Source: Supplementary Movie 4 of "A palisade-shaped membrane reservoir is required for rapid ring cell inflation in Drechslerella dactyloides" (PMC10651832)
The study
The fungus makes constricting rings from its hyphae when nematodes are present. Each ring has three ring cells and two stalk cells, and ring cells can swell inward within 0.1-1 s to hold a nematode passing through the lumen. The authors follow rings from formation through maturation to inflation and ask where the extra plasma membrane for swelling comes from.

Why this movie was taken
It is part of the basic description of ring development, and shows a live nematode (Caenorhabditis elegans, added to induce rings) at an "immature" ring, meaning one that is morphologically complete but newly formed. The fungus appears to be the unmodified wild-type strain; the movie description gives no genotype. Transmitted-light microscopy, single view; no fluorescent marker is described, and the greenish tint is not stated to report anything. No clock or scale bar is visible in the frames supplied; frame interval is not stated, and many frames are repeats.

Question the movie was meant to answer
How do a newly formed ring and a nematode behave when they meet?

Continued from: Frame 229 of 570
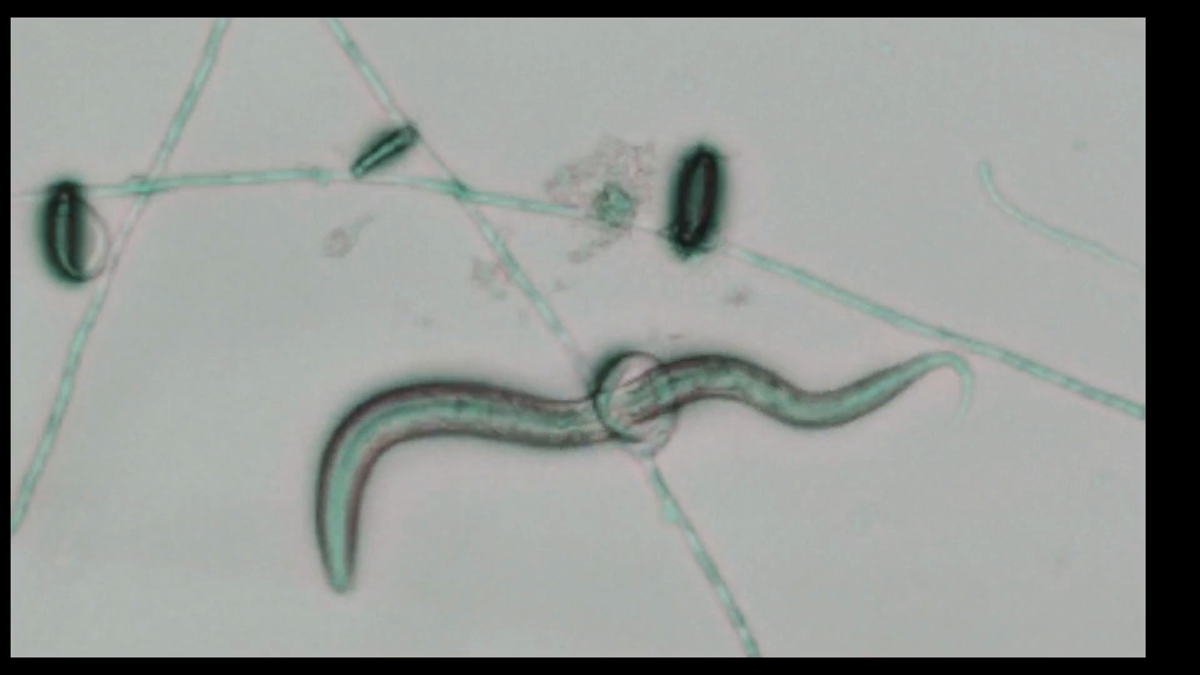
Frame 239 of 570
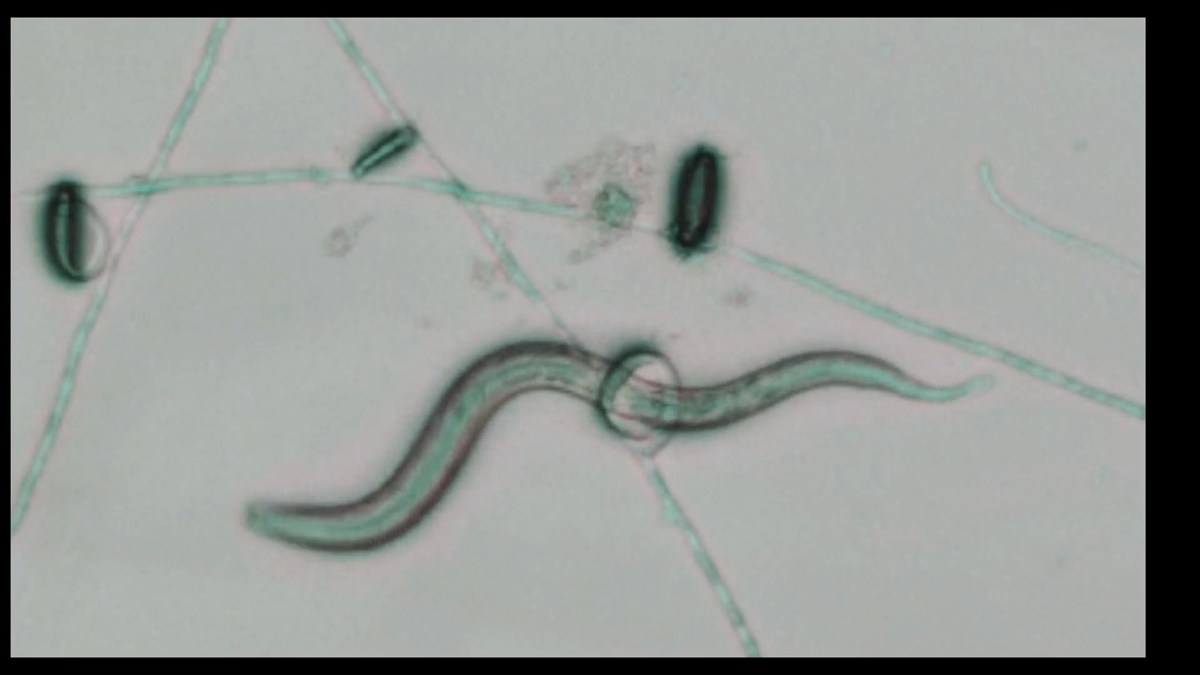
The nematode completes about half a bending cycle, and the ring transmits the wave while still resisting the body. The freed end curls a little tighter, straightens, then swings out to the opposite side, as expected when contraction passes to the opposing body-wall muscles. The shallow bend just ahead of the ring crosses it and reappears behind, pushing the next crest tailward. The ring therefore presses on the trunk without visibly interrupting the muscle sequence.

Passage remains slow: the probable grinder gains about half a body width, far less than the bends travel over the ground. The tail hook unrolls and the rear trails in an open, shallow wave, with no renewed buckling. Loss of forward motion is now mainly slip rather than folding.

The neck and fine lines persist at the rim while the body's bend there reverses, further favouring real compression over a pose effect. The ring looks narrower mainly because it tilts, and its cells show no abrupt inward swelling. A snug, unfired ring still fits best, but earlier partial swelling cannot be excluded.

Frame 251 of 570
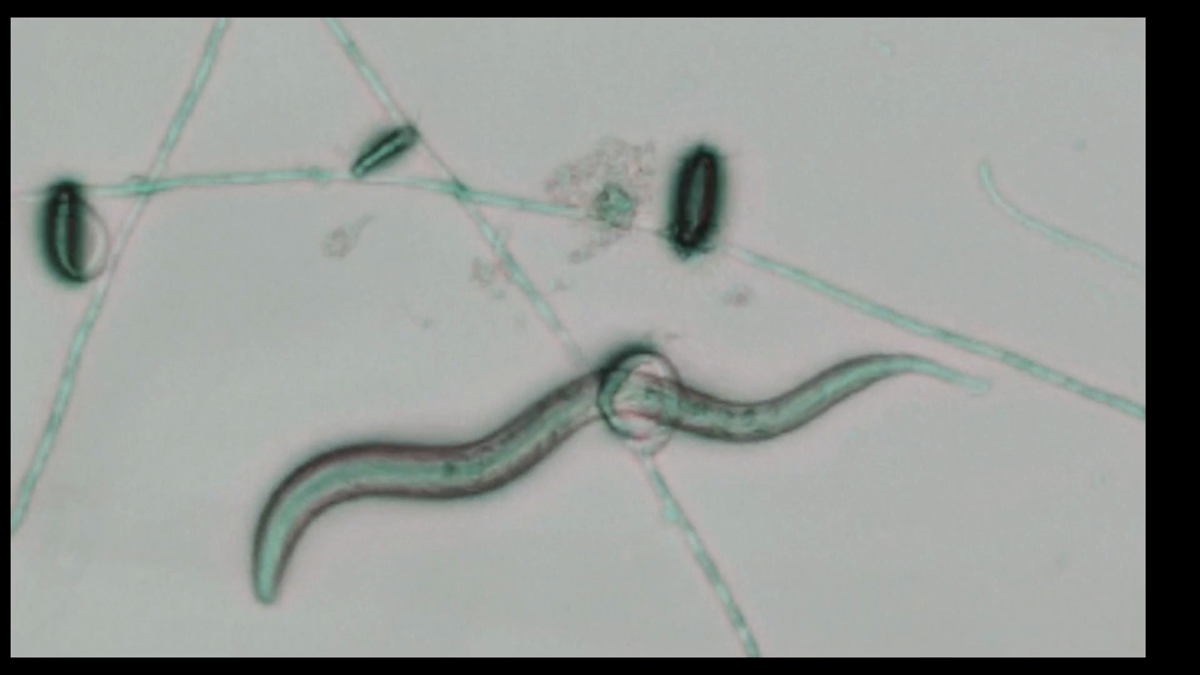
The nematode spends about half a bending cycle almost entirely on slip, gaining no clear length through the ring. Its freed end straightens, reaches forward, then hooks the opposite way as contraction passes to the opposing body-wall muscles. The bend behind the head travels back to the probable grinder, the bend ahead of the ring runs into the collar, and those behind it shift tailward. Yet the grinder stays about the same distance from the ring, and the tail tip barely moves. Both ends therefore agree that the wave moved along the body without carrying the body forward.

The forward reach is thus mostly straightening, not passage. After the earlier creep, this looks like a pause that slightly favours a firmer hold, perhaps because wider trunk has wedged in the collar. The neck remains at the ring, and pale zones beside it were already present. The ring cells show no sudden inward bulge, so passive wedging still fits best, with earlier partial swelling unresolved.

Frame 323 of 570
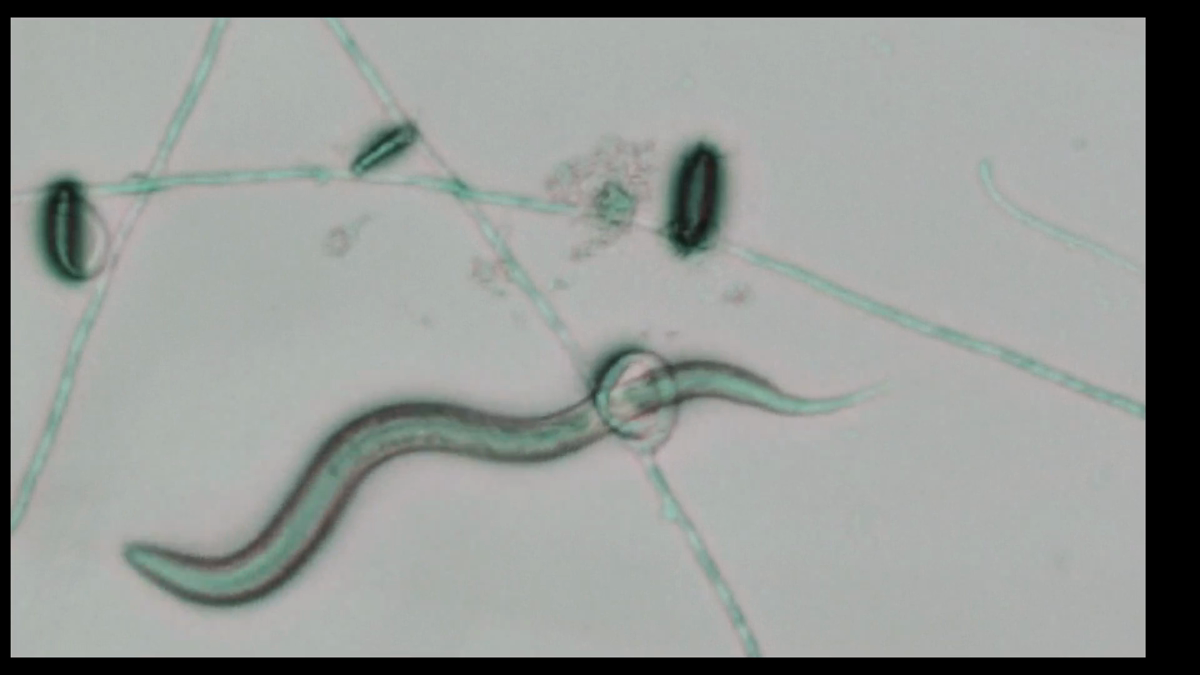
The nematode is sliding forward through the ring again, so the stall in my last note was a pause rather than the start of a firm hold. The probable grinder ends about two body widths farther from the collar, and the tail tip comes toward the ring by a similar amount. Both ends agree, so this is real sliding rather than straightening or stretching. It builds gradually as the freed end swings repeatedly from side to side and bends keep running tailward.

The average pace is no faster than before the pause, about 1.5 pixels per frame against about 2, so slip remains large and the ring still brakes the worm, even though a longer front is free to push and the trunk still to pass is beginning to taper. The neck stays at the ring as new tissue passes, so compression travels with the collar.

The ring cells tilt but show no sudden inward bulge. As the narrower rear reaches the lumen, a pale gap opens beside it, bounded by the straight inner edge of a ring cell as before entry, so that part of the lumen is probably still open. Sustained sliding argues strongly against full closure and favours an unfired, snug immature ring.

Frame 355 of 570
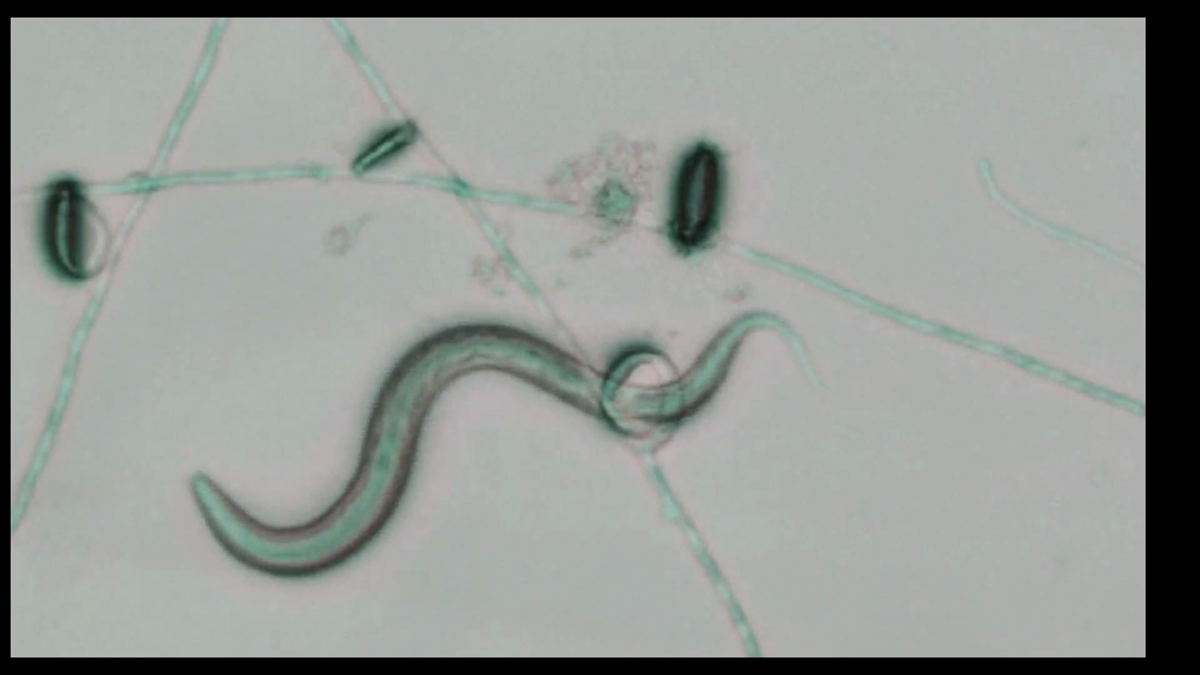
The nematode has switched from pushing forward to backing up, while the ring still shows no visible firing step. At first its bends run tailward, the tail draws closer to the ring and the front gains somewhat over half a body width. The worm then pauses with its tail nearly straight. After that the wave direction flips: the tail bends and hooks, and the trunk bends shift headward as the front curls more deeply. In C. elegans, different oscillators drive forward and backward crawling, with the premotor interneuron AVA and A-class motor neurons driving the backward one (PMC5780044); resistance or pressure at the collar may have prompted the switch, but a spontaneous reversal would look the same.

The reversal already gives back most of that early gain, so net passage is near zero. The headward bends show that muscles on both sides of the collar remain coordinated.

The pale gap beside the trunk inside the ring widens, because the tapering rear no longer fills the lumen. The ring cell beside it keeps its width and its straight inner edge, which favours unswollen ring cells, although the body still covers part of the ring.

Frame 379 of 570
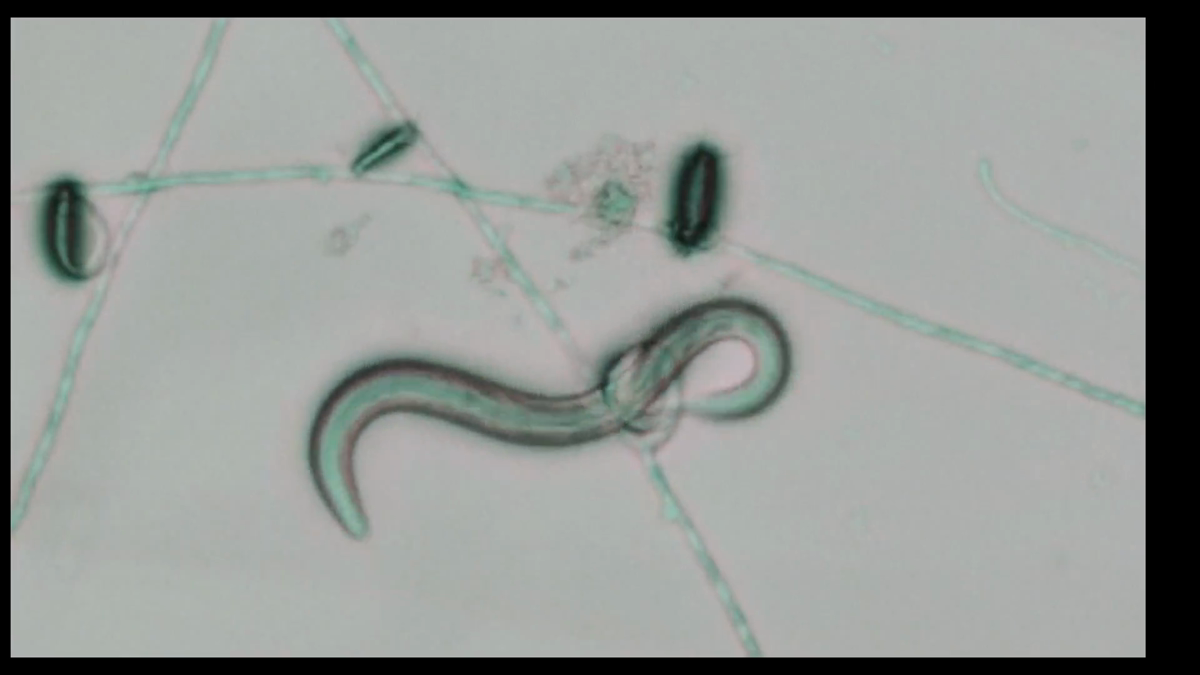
The nematode is now backing out through the ring, which still shows no visible firing step. Bends travel headward along the front as it straightens, swings across and curls again, and about three body widths of it are drawn back through the collar. Meanwhile, thicker trunk emerges on the tail side, where only the slender rear had lain. Both sides agree, so this is real sliding, and the reversal now gives back much of the length won by earlier forward strokes. At several pixels per frame, the worm backs through faster than it had pushed forward.

The rear does not back away as fast as trunk arrives. Its hook tightens into a loop with the tail folded toward the ring, probably combining active reverse bending with buckling.

Sliding in both directions argues further against a full clamp. The neck and fine lengthwise lines persist at the crossing, as a snug collar would produce. Open lumen stays visible beside the trunk for most of the withdrawal, with ring cells no thicker than before, and is lost only when the thicker trunk swings across it and the ring tilts.

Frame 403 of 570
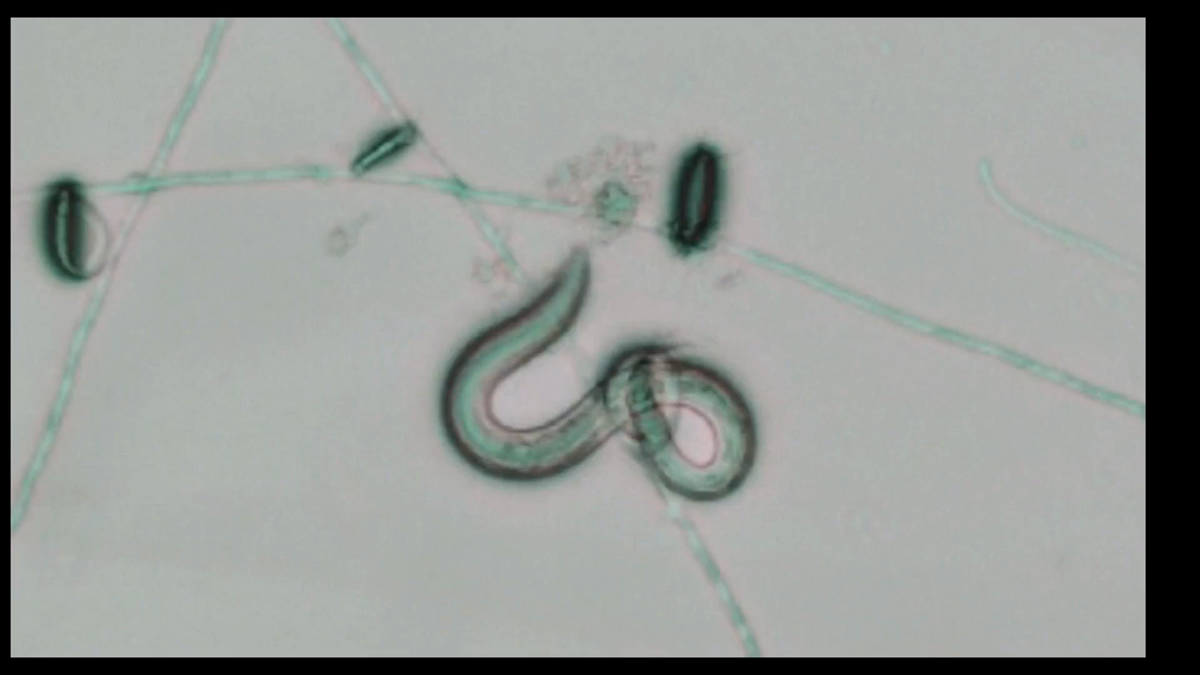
The nematode keeps backing out, then may begin to switch forward again, while the ring still shows no visible firing step. At first the bend ahead of the ring travels headward and deepens until the front curls into a tight hook, as expected when reverse-crawling muscle waves continue across the collar. By the end, roughly a body width or more has been drawn back, so the ring still permits sliding. The head tip then swings the opposite way and the deep bend lies nearer the ring. In free C. elegans, reversals often end in a deep head bend and a new heading, but this brief change could be only a head swing.

The rear cannot spread out as fast as trunk arrives. Its loop rolls over and the tail comes to lie across the ring; whether it passes over, under or back through the lumen is unclear. The overlap and tilt hide much of the ring, so slight swelling is harder to judge. The trunk still narrows where it crosses, consistent with a snug passive fit.

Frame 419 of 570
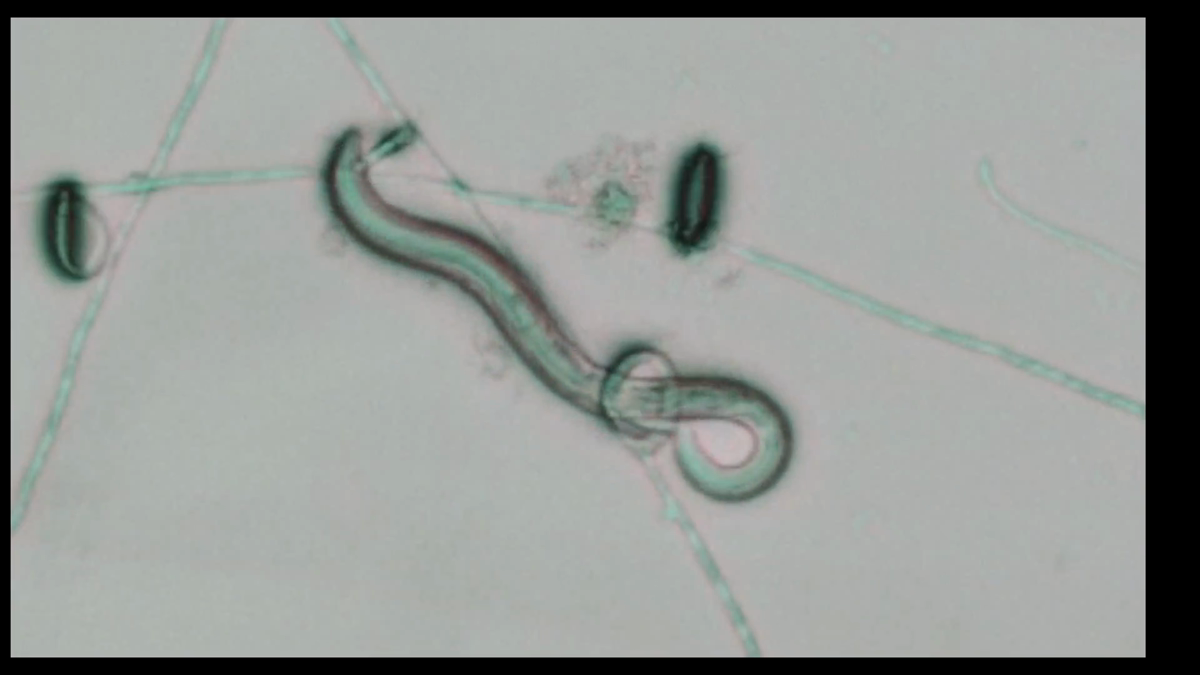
The nematode has resumed forward waves, confirming the switch suggested in my last note, but it gains little if any length through the ring. Its head swings over and hooks the opposite way, reaching beside a neighbouring ring without visibly entering it. The deep bend behind the head meanwhile runs into the collar and flattens, as body-wall contraction passes tailward. The probable grinder stays nearly the same distance from the ring, so the long reach is mostly straightening.

Late in the interval, the tail slips clear of the ring and curls beside it, while its loop shifts slightly away. Such quick release suggests that it lay over or under the ring rather than wedged in the lumen.

With that overlap gone and the ring more face-on, a pale crescent beside the trunk looks like open lumen, although a swollen, clear ring cell could look similar. The neck persists, but no sudden bulge is visible, so a snug unfired ring still fits best.

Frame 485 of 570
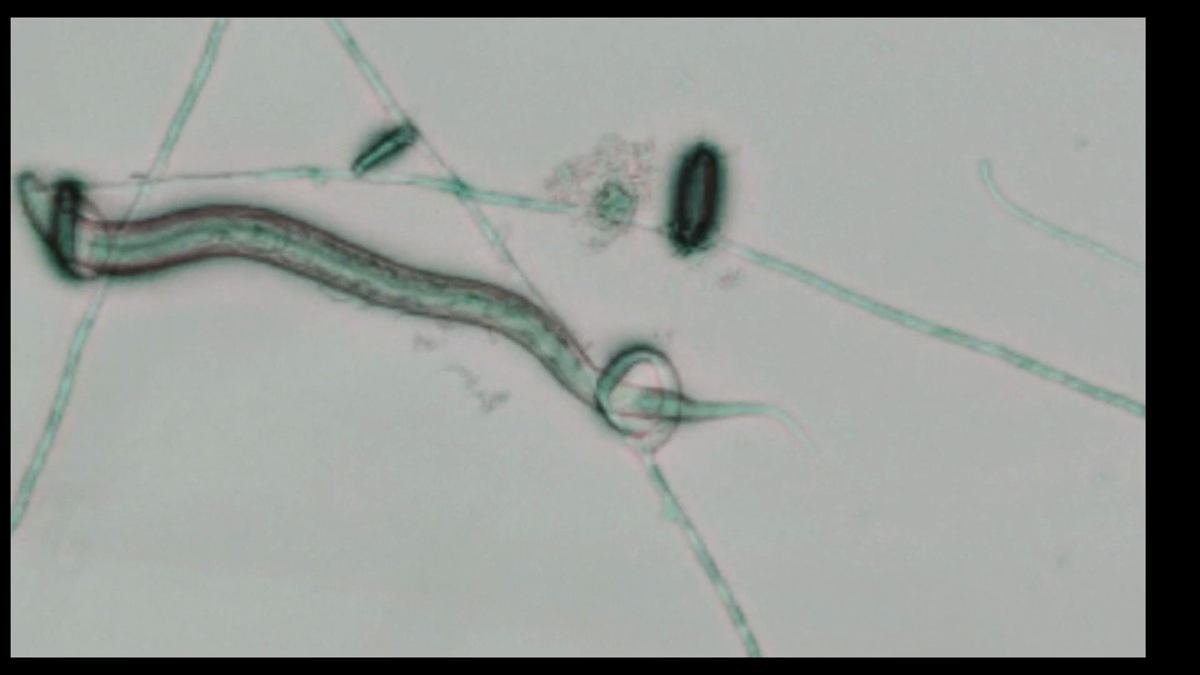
The nematode has nearly escaped the first ring, and its head has entered a second one. As forward bends run tailward, the rear loop unrolls and feeds through the collar, with much of the gain coming early. By the end only the slender tail remains behind, so the ring has let most of the trunk pass. Progress probably eases because the remaining body tapers and the long freed front gives the muscles more thrust.

With thinner tissue in the lumen, the first ring shows a slim rim and pale space beside the tail. This is the clearest evidence yet that its ring cells are not substantially swollen. It weakens my earlier alternative of partial inflation and favours passive squeezing, as expected of an immature ring.

The head meanwhile swings away from the small neighbouring ring and pushes through the farther one, its tip emerging and bending beyond. That ring stands nearly edge-on and shows none of the rounded lobes that inflated cells make in edge-on rings in the study's capture movie, so it has not visibly fired so far. Its maturity cannot be told.

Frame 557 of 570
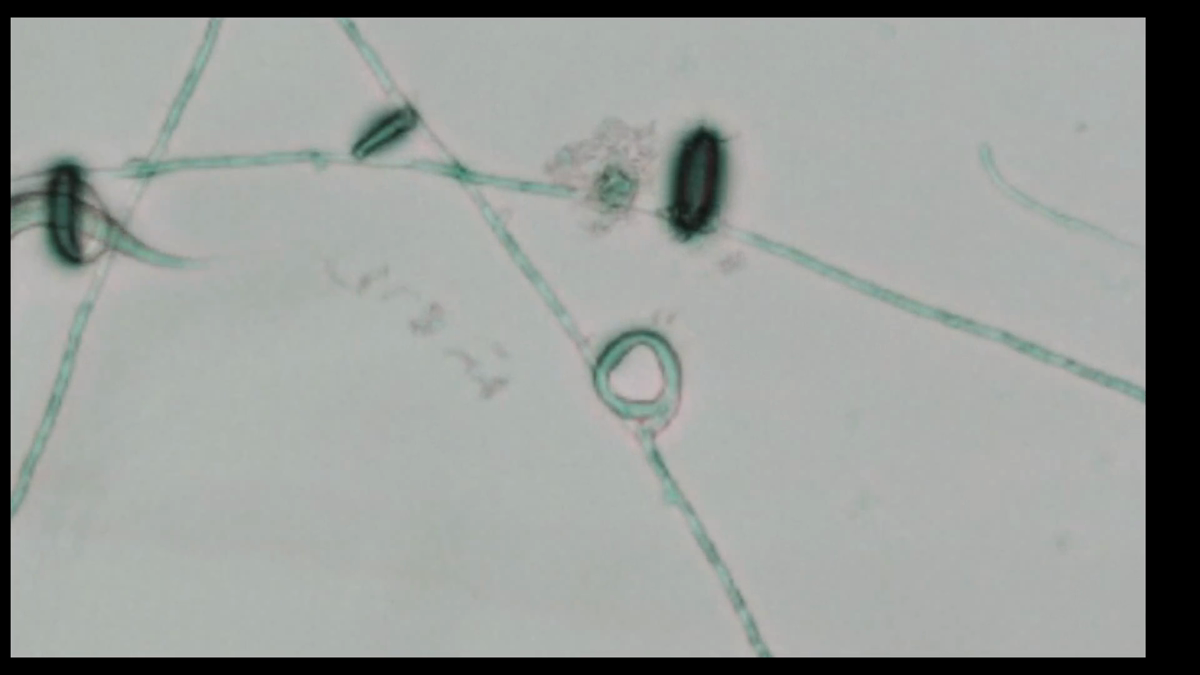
The first ring has released the nematode without firing. The tapering tail slips out early in the interval, leaving an open lumen bounded by three gently curved sides, its area within about 3% of that before entry. In the study's other movies inflated rings stay inflated, so this makes my lingering alternative of slight earlier swelling very unlikely. The collar was a snug, passive fit, and its cells survived prolonged rubbing and pulling with no obvious damage.

Once its tail is free, the worm crawls about as fast as on its approach, around 11 pixels per frame, five times its pace in the first ring. Its bends shift little over the ground while the tail follows the same curved path, so muscle waves now become forward travel rather than slip. This places the main brake at the first ring rather than in weak muscles.

The trunk also runs quickly past the second ring, leaving only the tail behind it. It probably goes through the lumen, because the ring turns more edge-on and the body kinks where they meet. The ring shows no bulging cells and has not clamped the body, so it is probably unready or untriggered. It is of similar outer size yet hardly slows the worm. The first ring may therefore have braked it partly because it lay flat, forcing the body to turn steeply to pass. Why contact fails, whether through sensing, wall or membrane reserve, remains unseen.

